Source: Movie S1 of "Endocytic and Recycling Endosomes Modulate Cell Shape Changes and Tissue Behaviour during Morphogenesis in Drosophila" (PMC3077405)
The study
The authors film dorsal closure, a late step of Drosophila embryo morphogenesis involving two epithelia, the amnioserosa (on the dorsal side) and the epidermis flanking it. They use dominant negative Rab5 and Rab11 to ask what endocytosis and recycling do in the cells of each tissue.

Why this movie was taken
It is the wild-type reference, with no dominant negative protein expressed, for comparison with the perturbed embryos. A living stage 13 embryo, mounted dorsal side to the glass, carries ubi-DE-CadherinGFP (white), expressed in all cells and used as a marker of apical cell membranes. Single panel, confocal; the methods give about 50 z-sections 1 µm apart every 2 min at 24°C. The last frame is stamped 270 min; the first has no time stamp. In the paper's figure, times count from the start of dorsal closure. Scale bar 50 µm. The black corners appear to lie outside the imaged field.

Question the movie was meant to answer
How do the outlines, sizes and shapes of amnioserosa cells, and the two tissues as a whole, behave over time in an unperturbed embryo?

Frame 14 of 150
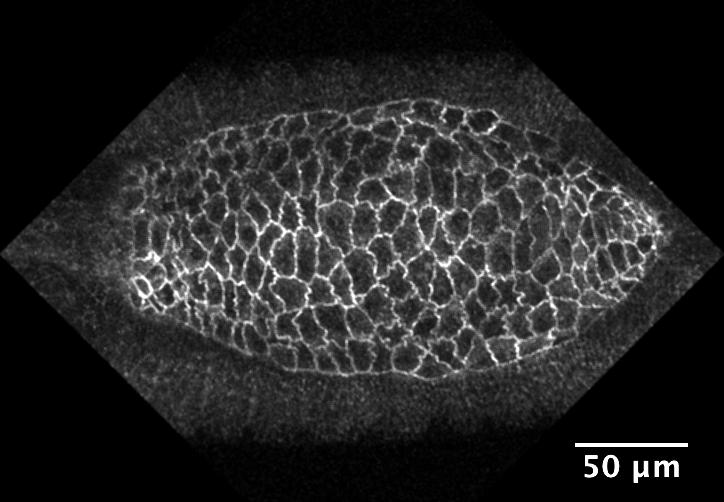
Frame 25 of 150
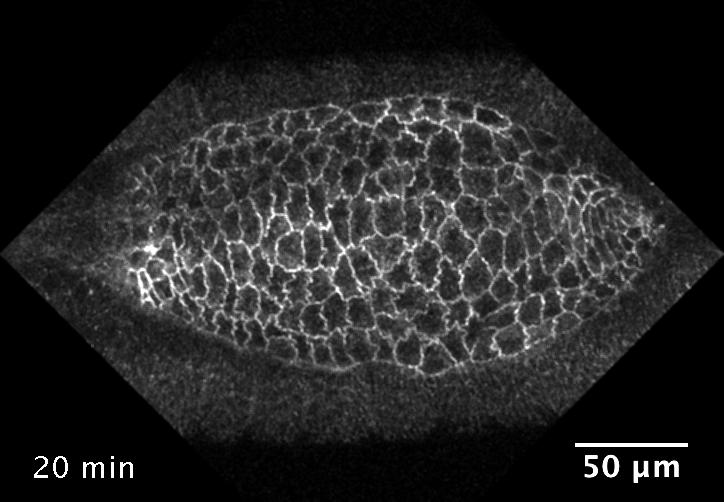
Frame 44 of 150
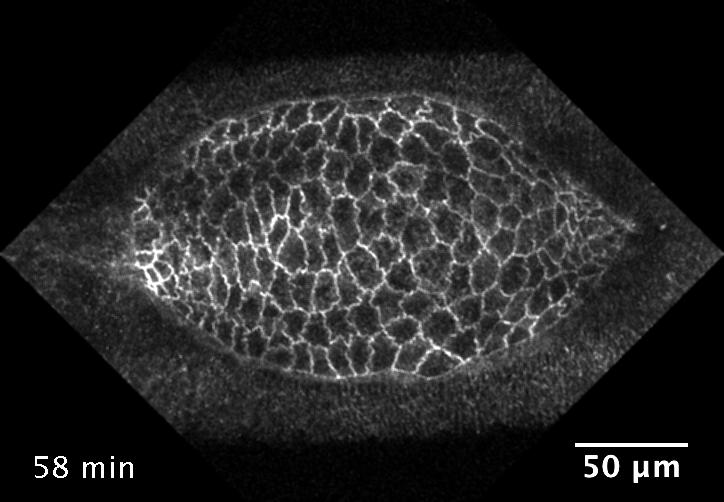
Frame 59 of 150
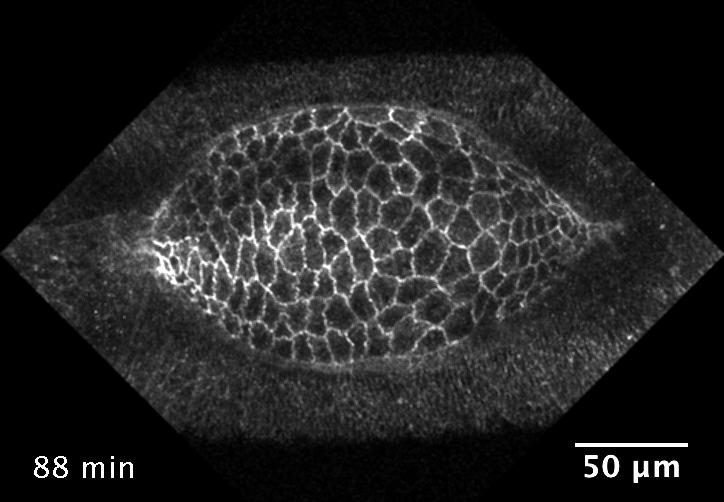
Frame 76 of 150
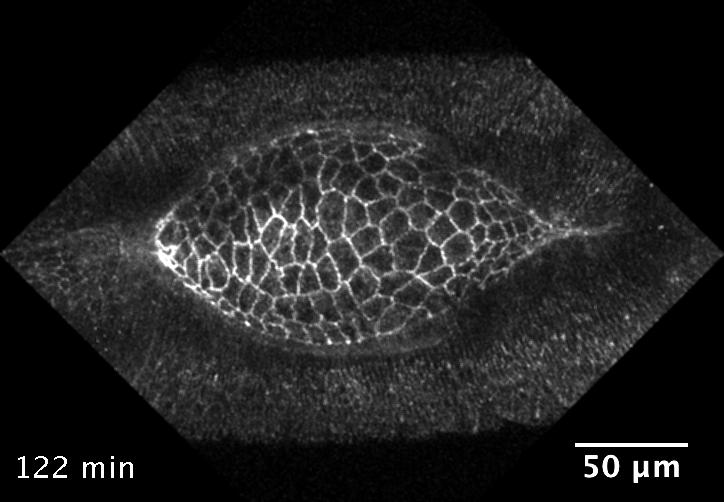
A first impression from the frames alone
The apical interior of single cells brightens transiently, apparently when the cell is broad rather than contracted. Some cells fill with DE-CadherinGFP signal across the apex (frame 43 is clearest), and the neighbouring frame shows a narrower, darker cell at that place. Early frames hint at the same trend: small crumpled cells look dark inside and broad ones greyer. Simple crowding of apical membrane in contracted cells predicts the opposite. Possible causes are medial cadherin clusters, a wave of endocytic vesicles, a domed apex facing the objective, or apices sitting at a different depth. The notes do not describe it, and it could connect pulsing to cadherin traffic.

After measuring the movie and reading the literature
Pulsing cells look slightly brighter inside when broad
In one filmed fly embryo, the middle of most pulsing cells in the tissue that closes the back looks a few per cent brighter for an adhesion protein when the cell is broad, and single cells occasionally flash for one frame; why is untested, and a moving cell surface sampled in coarse optical steps could explain it.

The cause cannot be tested from these movies: there is no neutral membrane marker, apex height or unprojected stack. What can be tested is whether brightness follows breadth.

Amnioserosa cells pulse, narrowing and widening every few minutes (1.5-6 min). The named anterior cell does fill with cadherin-GFP at frames 41 and 43, and is dark and narrow at 42 and 44. But it is also dark at frame 45 when nearly as broad as at 43, so breadth is not sufficient.

Across this movie the coupling is common but small. Interior brightness rises with area in 154 of 204 tracks by the interior median and 173 of 204 nearer the border, with pooled rank correlations of 0.17-0.29 and a few per cent of brightness per pulse. Flashes are rare and loosely tied to breadth: 74 of 159 are in broadened cells and 33 in narrowed ones, only 74 of 1,899 broad observations flash, and among the 51 strongest the split is 22 to 17. Darkening on narrowing is the firmer half: 71 of 121 dark outliers are narrow, 11 broad.

Synthetic images with constant interiors give slightly negative correlations, so border blur does not explain the trend. Neighbours do not share it. Two measurements went the other way: a fixed-size core gave -0.05, and before split cells were re-merged flashes showed no broad bias, though the area trend kept its sign.

The trend has the same sign in four of four other movies, weakly in three; the flash bias repeats only in the second wild type. Edges brighten with area too in two of the four. With one embryo each and a wild-type amnioserosa as weak as the mutants, nothing follows about Rab5 or Rab11.

I think geometry is likeliest: a thin apex sampled by sections 1 um apart projects brightly when flat and in plane, dimly when tilted, folded or sunken. This is inference. A real swing in apical cadherin remains possible, at about 13%.

The source paper does not plot interior brightness in the figures viewed (3, 5, 6, S1, S3, S5) or mention it in the text read. Its Figure S1 legend reports less apical cadherin in Rab11DN cells that expand over hours, a different process. The nearest paper opened, PMC6291457, treats junctional cadherin and medial myosin in pulsing amnioserosa cells; only the weak in-phase interior signal is left as unreported, within a limited search. A neutral membrane marker beside cadherin, in fine z-steps every 10 s, would decide it.

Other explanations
1. Real gain of DE-Cadherin in or under the apex during expansion (clusters, delivery, uptake): about 15%, untested. For: density rises instead of diluting; trend repeats in S4. Against: diffuse fills rather than puncta; about one frame long; trend persists with Rab5 or Rab11 blocked; only 74 of 1,899 broad observations flash. The smaller values in S2 and S6 are not evidence for trafficking, because wild-type-amnioserosa S5 is as weak, interior background is higher (67-76 against 46 grey levels), and n = 1 each.
2. Different cytoplasm or yolk fluorescence and scattering beneath a thinned cell: about 12%, not separable in one projected channel.
3. Border blur or segmentation error: about 8%. The synthetic null gives the opposite sign, and uncorrected segmentation gives the same sign of trend; but the broad bias of flashes appears only after re-merging, and the re-merging was not itself checked by hand over all cells.
4. Tissue-wide focus change or bleaching: not supported. No sign of splicing in frame differences.

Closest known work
Nearest opened: PMC6291457 (Sumi 2018, passages by keyword): amnioserosa, E-cadherin with myosin, pulses, junction length and endocytic junction removal. Same tissue, protein and pulsing; differs in measuring junctional cadherin and medial/junctional myosin. What is left is only the weak in-phase relation of interior cadherin-GFP brightness to area. PMC4656187 (Machado 2015, passages): area fluctuations with myosin pulses of 1.5-6 min, measured on curved surface layers that follow the apices; no interior cadherin in the passage returned. PMC3208594 (2011, passages): same marker, antibody uptake of DE-Cadherin into vesicles over 10-60 min, no pulse phase. Not opened, search results only: PMC3174941, PMC4718732, PMC5589913. Five open-access title/abstract searches found no report of this coupling; weak evidence of absence.

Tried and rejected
Fixed 60-px core (rho -0.05): set aside because it samples nearer the border in small cells. First watershed: no broad bias of flashes; on viewing, several bright cells had been split and scored narrow, so weak internal boundaries were re-merged. Tissue-wide focus and neighbour effects: rejected. Rate of change: residual brightness follows the preceding area gain (+0.18) and opposes the next change (-0.13), as in-phase coupling predicts; 2-min frames cannot resolve a lead or lag of pulses of 1.5-6 min. A check gave no output and was rerun as 27 and 28.

